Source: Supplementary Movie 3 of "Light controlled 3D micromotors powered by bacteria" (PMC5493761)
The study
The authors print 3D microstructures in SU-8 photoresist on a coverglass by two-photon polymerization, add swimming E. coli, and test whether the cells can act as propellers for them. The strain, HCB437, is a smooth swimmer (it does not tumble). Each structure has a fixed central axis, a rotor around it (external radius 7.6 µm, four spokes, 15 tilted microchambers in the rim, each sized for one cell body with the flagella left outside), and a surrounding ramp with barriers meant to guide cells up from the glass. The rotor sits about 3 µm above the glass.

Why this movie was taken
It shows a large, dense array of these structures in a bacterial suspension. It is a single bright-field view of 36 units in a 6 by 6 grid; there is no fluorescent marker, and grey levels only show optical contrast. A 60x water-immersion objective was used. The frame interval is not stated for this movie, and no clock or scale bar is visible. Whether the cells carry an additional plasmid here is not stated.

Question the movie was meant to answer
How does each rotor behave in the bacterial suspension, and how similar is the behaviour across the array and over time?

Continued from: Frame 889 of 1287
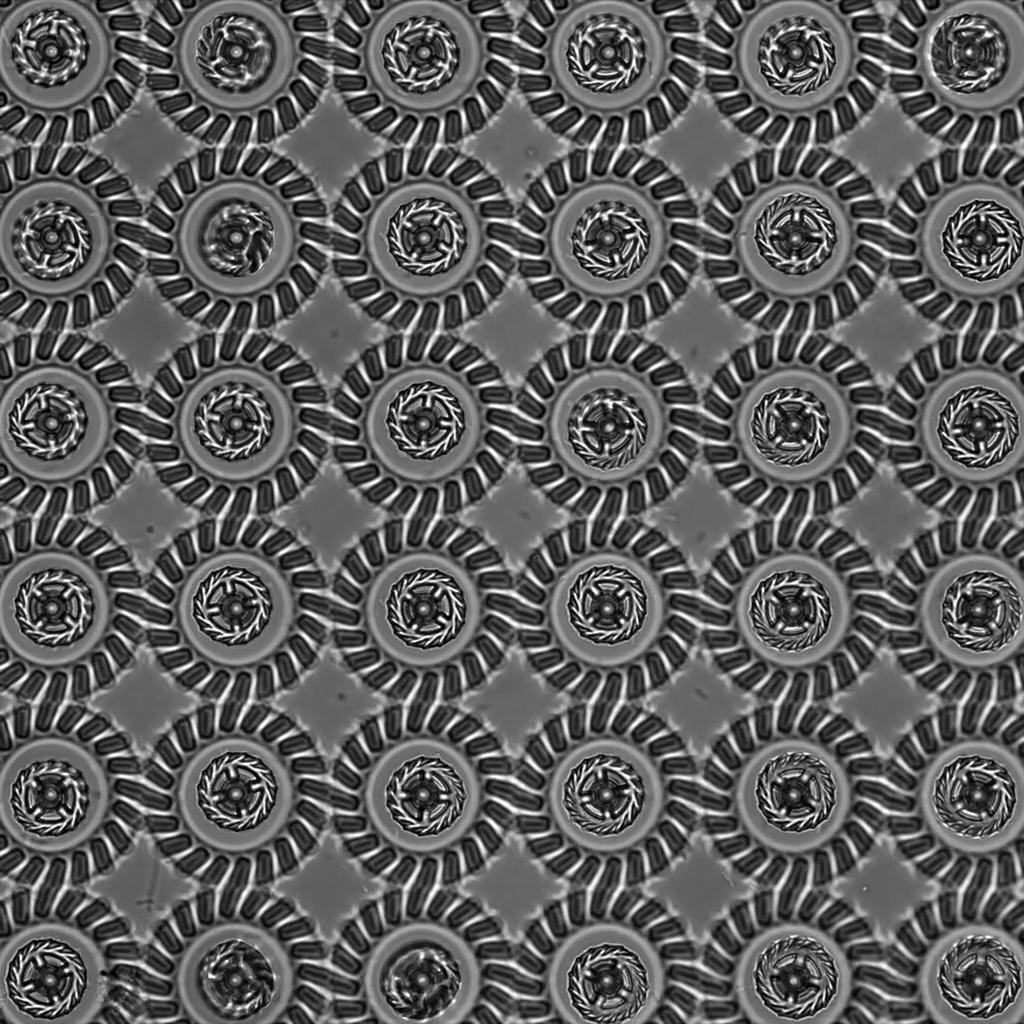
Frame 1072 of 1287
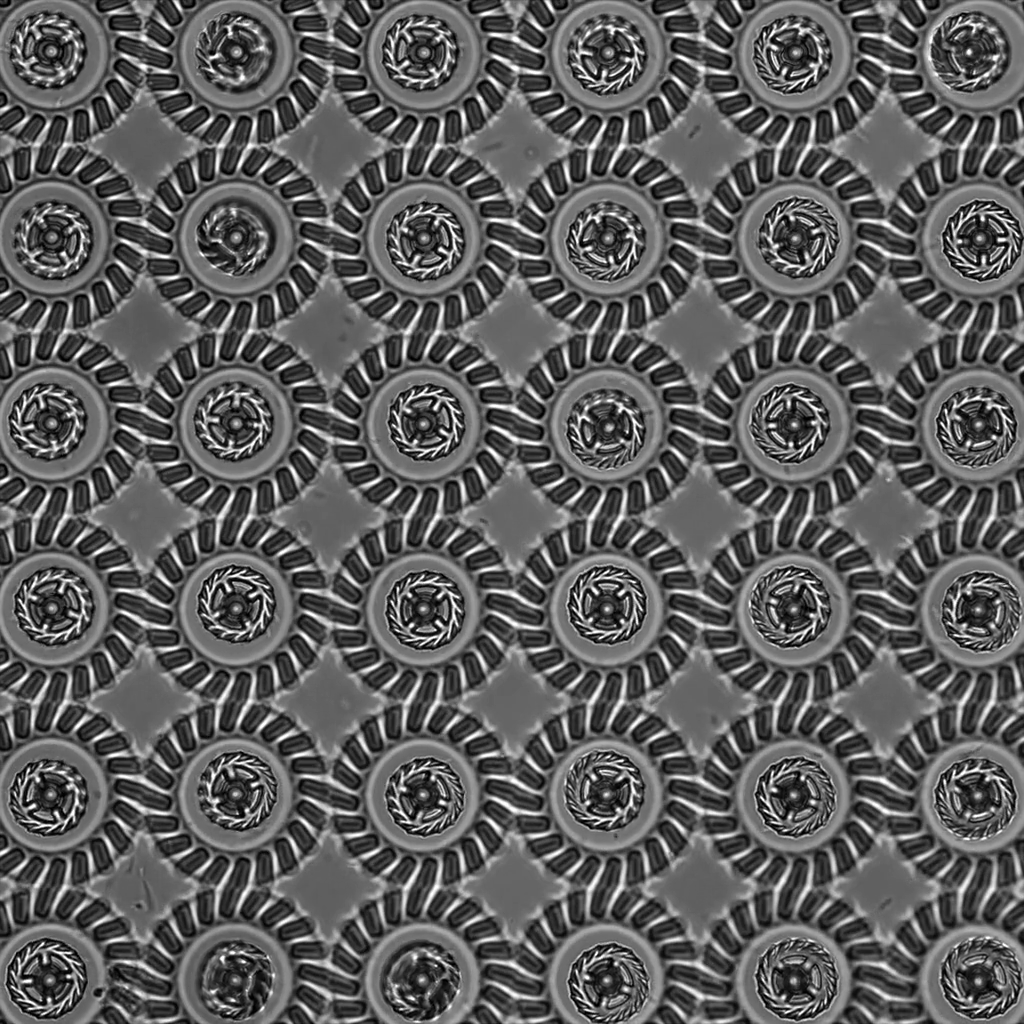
A second motor fails late in the movie. The sixth rotor of the third row, directly below the one already jammed, turns at about 1.85 degrees per frame and then halts near frame 1063, within about ten frames and with no gradual decline. So sharp a stop again fits a mechanical jam better than cells tiring or leaving one by one, though what blocks it is not visible.

The other 34 keep turning counterclockwise, so the trapped *E. coli* probably still supply about the same torque. In the second-row tilted rotor the lean circulates from the lower right, over the top and down to the lower left, about 0.7 of a circuit in 183 frames or roughly 260 per circuit. Smaller changes occur elsewhere: the fifth top-row rotor, the slowest, speeds up by about a tenth near frame 900, and the fourth of the second row slows by about as much. Gain or loss of a cell could do this, but so could friction.

Free rods still come and go without building up on the glass. The long body in the lower-left gap now looks bent and has swung, so it is probably a flexible filament held at one point.

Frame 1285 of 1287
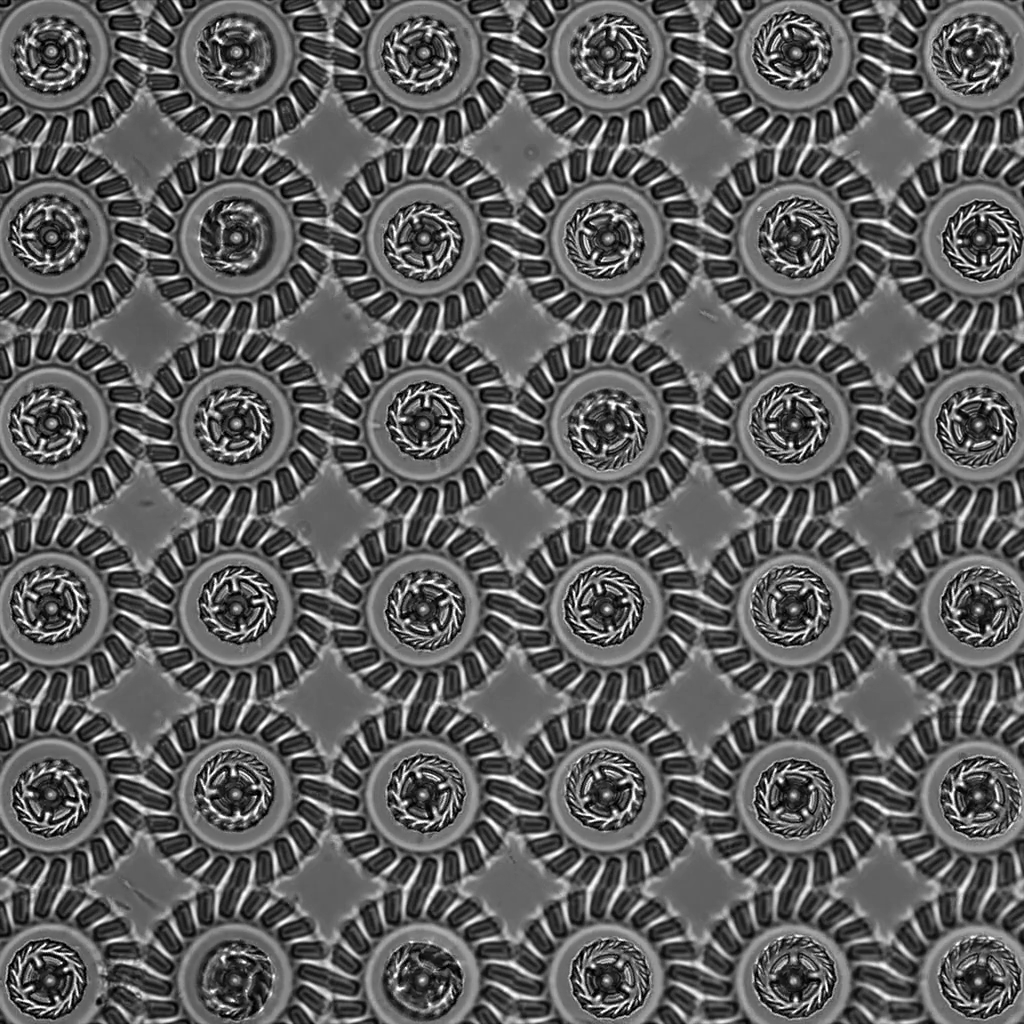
The trapped *E. coli* keep 34 of the 36 rotors turning counterclockwise to the end, with no decline in the typical pace. In the second-row tilted rotor the lean travels from the lower left, through the bottom, right and top, to the left. That is about 0.85 of a circuit in 213 frames, or 250 per circuit, close to its earlier pace, which fits stable chamber filling and flagellar motors still powered by proton flow. The fourth rotor of the third row carries its milder lean roughly once around.

The sixth rotors of the second and third rows stay motionless. Around both rims, small bodies flicker at fixed spots, several of them about one chamber spacing apart, while equally contrasted edges of the ramp do not. Trapped cells are therefore probably still wriggling or pushing against rotors that cannot move, which points to a blocked axis or rim rather than to loss of motors.

Neighbours share no common phase, as expected if each rotor is driven by its own cells. Free rods still pass over the glass, leaving swimmers available as possible replacements, though no docking or exchange is resolved.

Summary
Each rotor behaves as a small machine that turns *E. coli* swimming thrust into rotation. By design, a cell body sits in a tilted chamber while its flagella, driven by the proton motive force [PMC6092124], push from outside. The same tilt in every chamber should add the thrusts into one torque, and drag balances that torque at once. All 36 rotors turn counterclockwise from frame 1. Of these, 34 turn to the end without pause or reversal, making about 5 to 8 turns each, at a mean 1.85 degrees per frame. Two neighbours at the end of their rows stop abruptly and stay stopped: the sixth rotor of the second row near frame 343, and the sixth of the third row near frame 1063. Before stopping they turned as well as the others, the first being the fastest of all. Free cells come and go throughout. Loading and departure are never resolved, but flicker at discrete spots on the stopped rims suggests that trapped cells are there and still active. In the same paper's Supplementary Movies 1 and 2, fluorescence shows cell bodies in most or all chambers of the same rotor design.

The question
Answered, except for absolute speed. Direction is uniform across the array. Speed is similar but not identical: among the 34 that keep running it varies by 12% (standard deviation), from 1.36 to 2.23 degrees per frame, or about 264 to 161 frames per turn. Each rotor largely keeps its own pace, since fast and slow units in the first third of the movie are still fast and slow in the last third, and the typical speed does not decline. Exceptions are the two stops, a 15% slowing of the fourth rotor of the fifth row, a temporary slowdown of the third rotor of the fourth row (about frames 330 to 460), and changes near a tenth in a few others. Phases are unmatched and a few rotors tilt strongly. Without a frame interval I cannot give revolutions per minute, and start-up was not recorded.

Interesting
First, the two stops look mechanical. Each rotor goes from full speed to zero within a few to about ten frames, and about nine spots around each stopped rim keep flickering while ramp edges do not. Cells jammed with their rotor explain this better than cells leaving or losing power. I am confident of the stops, moderately sure of the jam, and do not see what blocks them. Label the cells and flagella in a stalled rotor, then nudge it free with optical tweezers: it should restart at once if the cells still push.

Second, in the strongly tilted rotors the tilt rides with the rotor, turn for turn, which rules out independent precession there and favours uneven loading or a misshapen rim. In the third rotor of the fourth row the lean instead slid around the rim during its slowdown, so play on the axis can change both fit and speed. Map filled chambers against tilt, and image empty rotors.

Third, neighbouring rotors hold different speeds for the whole movie; the second top-row rotor takes about 194 frames per turn and the one below it about 254. Filling, cell strength or axis friction could set this. Count labelled cells against speed, then change the proton motive force: rotors should scale together if friction and filling are fixed. Separately, granular material seen beside the second bottom-row unit by frame 133 creeps across the ramp to the edge of the first unit's ring by about frame 860, yet that rotor does not slow. Membrane staining would show whether it is a clump of cells or debris.

